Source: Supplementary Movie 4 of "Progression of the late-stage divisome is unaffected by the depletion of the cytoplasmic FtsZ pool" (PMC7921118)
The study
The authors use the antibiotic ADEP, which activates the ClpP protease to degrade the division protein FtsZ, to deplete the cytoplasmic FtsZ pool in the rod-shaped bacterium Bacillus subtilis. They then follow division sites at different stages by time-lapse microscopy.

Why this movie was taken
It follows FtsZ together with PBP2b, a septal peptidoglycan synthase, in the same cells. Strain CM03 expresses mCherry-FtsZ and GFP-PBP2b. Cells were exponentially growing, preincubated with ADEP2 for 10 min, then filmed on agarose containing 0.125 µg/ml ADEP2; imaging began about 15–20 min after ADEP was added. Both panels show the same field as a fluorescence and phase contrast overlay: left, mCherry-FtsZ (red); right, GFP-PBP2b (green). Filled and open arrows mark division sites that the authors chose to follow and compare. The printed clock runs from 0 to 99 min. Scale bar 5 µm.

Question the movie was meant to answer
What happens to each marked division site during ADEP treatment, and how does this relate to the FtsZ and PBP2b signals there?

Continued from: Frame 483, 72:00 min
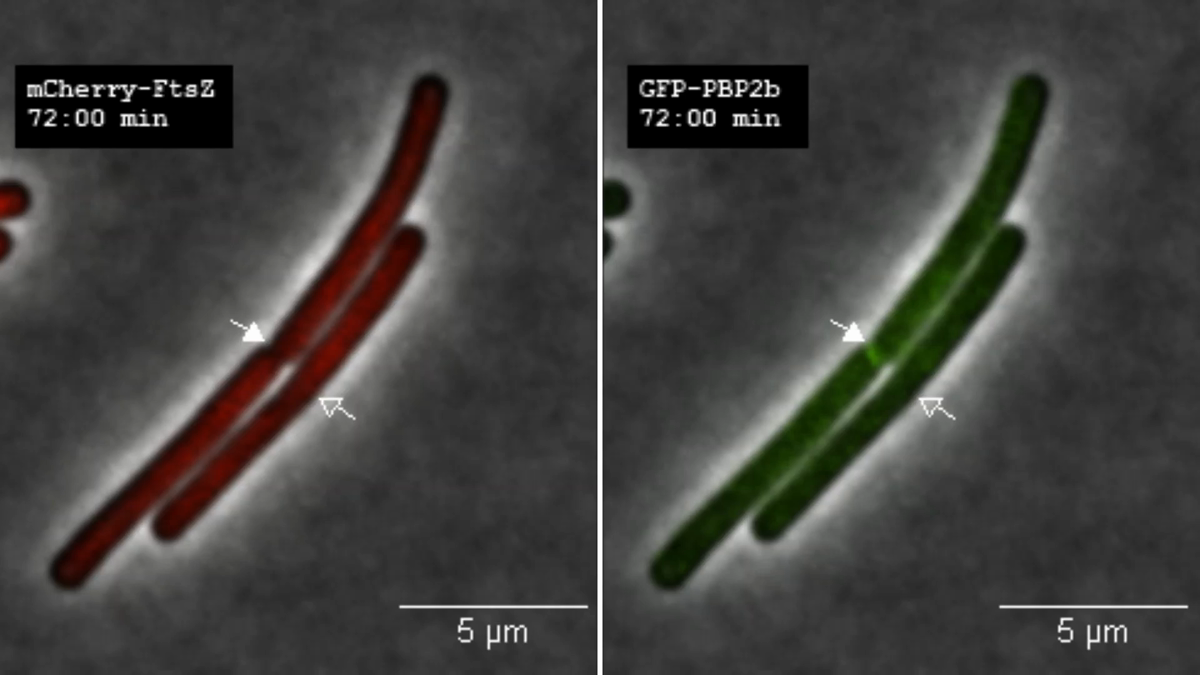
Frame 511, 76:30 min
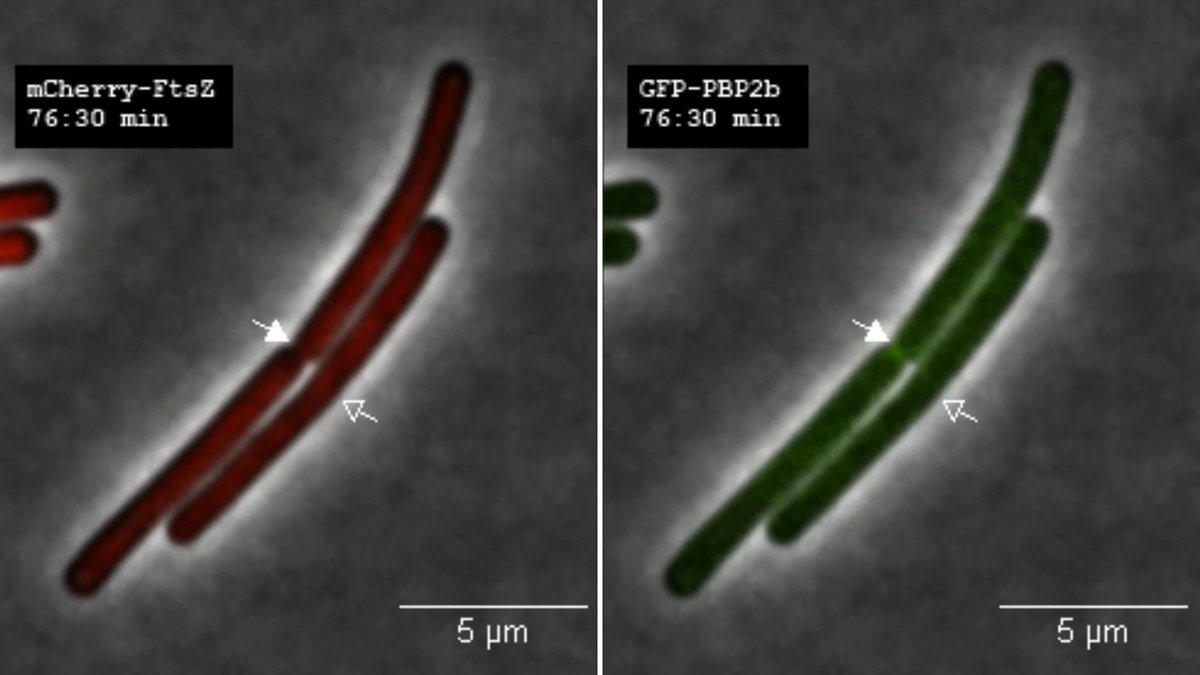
The daughters at the filled arrow are still coming apart slowly, while the last PBP2b concentrated at their septum dwindles. PBP2b fades from a bright narrow streak to a dimmer patch lying in the notch. In *B. subtilis* the Min system normally clears PBP2b and its partners from completed division sites [PMC2844427], which may be happening here; bleaching or focus could add to the dimming. The break in diffuse mCherry persists, and the notch is slightly more step-like, as if the joined ends are beginning to round or shift against each other. Autolysins are probably still cutting the wall, but the daughters have not separated.

Both cells lengthen by only about 3–5%, compared with nearly 10% over a similar interval near 36 min. Growth has been slowing since about an hour into the movie. ADEP alone is an incomplete explanation: at low doses *B. subtilis* goes on growing into long filaments for hours [PMC8182300], and GFP-FtsZ cells in the companion movies, at twice this dose, still add about 5–9% every 5 min at 80 min. Agarose conditions or light exposure probably contribute. The open-arrow cell still forms no FtsZ or PBP2b band and remains undivided.

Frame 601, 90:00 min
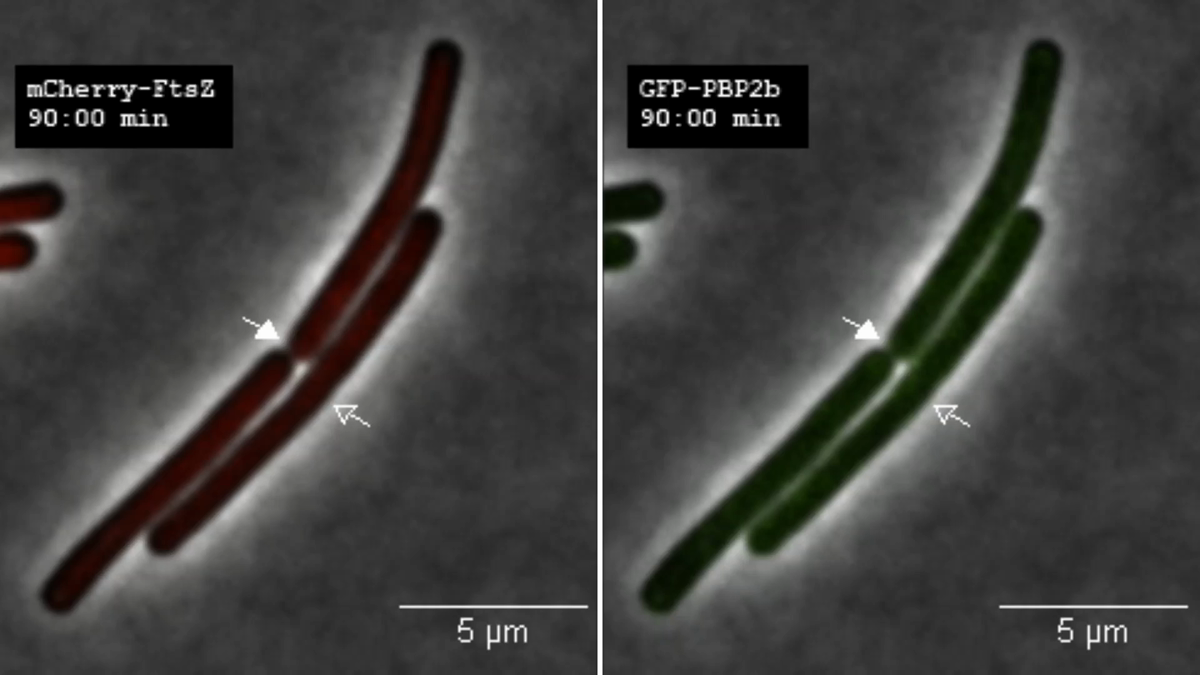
The surviving site has now almost certainly completed division: its two daughters end in separate, rounded poles, offset from each other and at most touching at a corner. The notch deepens by 85:30, and by 90:00 a clear cleft runs between the poles on both sides, with diffuse mCherry stopping at each end. Autolysins have probably cut most of the shared wall, letting turgor round the poles. This strongly supports the septal closure I could only infer earlier, and the separation followed more than 40 min after the Z-ring vanished. PBP2b shrinks to a faint patch by 81:00–85:30 and is no longer concentrated there at 90:00, as expected once septum building ends.

The open-arrow cell remains one rod without a ring or cross-wall. Both lineages lengthen by only about 6% in 13.5 min, so growth keeps slowing. Diffuse mCherry, which peaked near 50 min, drops by about 40% in this interval, and diffuse PBP2b by about 30%, with nearby cells dimming too. Cells this slow dilute little, so bleaching, weaker synthesis or breakdown must contribute; with the signal rising while the young ring was lost and falling only much later, it does not track FtsZ depletion.

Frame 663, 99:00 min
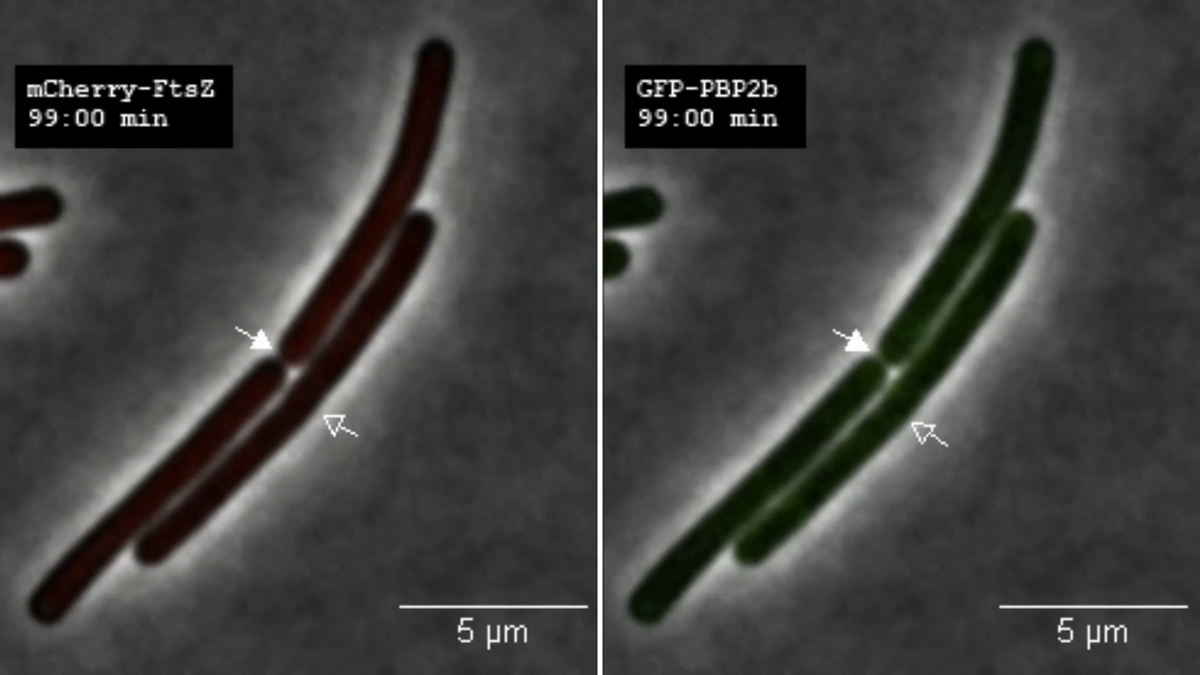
The outcome at both sites is now settled, and little changes except that growth slows further. At the filled arrow, the two daughters keep separate, rounded poles with a clear cleft between them and no PBP2b concentrated there, so division is complete. The open-arrow cell remains one rod about 11–12 µm long, without a ring or cross-wall. Each daughter is itself roughly 9 µm long, yet neither gathers FtsZ or PBP2b into a band, so finishing one division did not restore the ability to start another.

Both lineages lengthen by only about 2% in 9 min. Diffuse mCherry dims further, including in nearby cells, with bleaching still possible.

Overall, the movie fits a point of commitment: a young ring needs FtsZ resupply, whereas a site that has recruited PBP2b can constrict and outlast its ring. One pair of sites shows this association but cannot prove that PBP2b itself confers the protection.

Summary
*B. subtilis* divides by assembling a treadmilling FtsZ ring, which recruits synthases such as PBP2b to build a cross-wall. ADEP-activated ClpP degrades FtsZ, so the ring loses its cytoplasmic supply. At 0:00 both sister cells hold an FtsZ band, but only the filled-arrow site has PBP2b above background at the band, and only weakly. The open-arrow ring weakens by 4:30 and is gone by 13:30, and it never returns. At the filled arrow, FtsZ condenses, and PBP2b rises sharply at 18:00–22:30 and keeps accumulating to 36:00. The FtsZ band shortens as PBP2b loads, from about 0.7 to under 0.6 µm by 27:00, and vanishes by 45:00. PBP2b clearly shortens only after 36:00, then lingers as a weakening remnant. One-sided gaps in cytoplasmic signal appear at 45:00 and 54:00, a break across the cell and a deepening notch from about 63:00, and rounded daughter poles are separate by 90:00. Septum closure before that is inferred. All cells keep elongating, more slowly after the first hour, and none forms a new ring by 99:00.

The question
The movie clearly shows the fate of both marked sites. The open-arrow site, with FtsZ but almost no PBP2b (0:00), loses its ring by 13:30, and its cell stays an undivided rod (99:00). The filled-arrow site, with FtsZ and early PBP2b, gathers more PBP2b, narrows its ring (from 18:00–27:00), loses FtsZ before PBP2b (40:30–49:30) and divides, with separate poles by 90:00.

It answers the relationship only partly. PBP2b accumulation goes with survival and completion, which fits a commitment point after which normal FtsZ supply is dispensable. Other work agrees: when FtsZ treadmilling was stopped with a drug, the amount of PBP2B at the ring predicted which rings went on to constrict, better than FtsZ did [PMC8079713]. With two sites and no untreated control, PBP2b here could mark maturity rather than confer protection. Diffuse mCherry does not report the FtsZ pool: it almost triples by about 50 min, then falls.

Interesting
1. Most PBP2b arrives from 18:00 onward, well after the sites have diverged, and the filled-arrow FtsZ band sharpens by 13:30. Commitment may therefore depend on ring condensation or an earlier divisome protein, or on a small early PBP2b pool. I am confident of the order and unsure of the cause. Many sites could be scored by FtsZ and PBP2b intensity at ADEP addition, and PBP2b could be depleted before ADEP.

2. Diffuse mCherry rises almost threefold while the young ring is lost and no new ring forms, whereas diffuse GFP-PBP2b stays nearly level. FtsZ tagged with GFP at its N-terminus is largely spared by ADEP-ClpP, losing only its C-terminal tail [PMC7327170], so mCherry-FtsZ may outlast the untagged protein yet be unable to sustain a ring. The rise is clear, assuming constant display scaling; the explanation is a guess. Immunoblots for FtsZ and mCherry in CM03 over time would test it.

3. The lost ring was in the shorter cell (about 3.4 versus 4.7 µm at 0:00), so cell-cycle stage could explain the difference. The lengths are clear, but the explanation is speculative. Length-matched cells and a DNA marker would separate ring maturity from chromosome state.

4. Elongation slows in both lineages, from nearly 20% in 13.5 min before 72:00 to about 11% in the following 27 min, whether or not the cell divided. Companion GFP-FtsZ cells at twice the dose slow less, so phototoxicity or nutrient limits are as likely as wider ClpP misregulation. Untreated, Δ*clpP* plus ADEP and FtsZ-depletion controls under identical imaging would distinguish these.

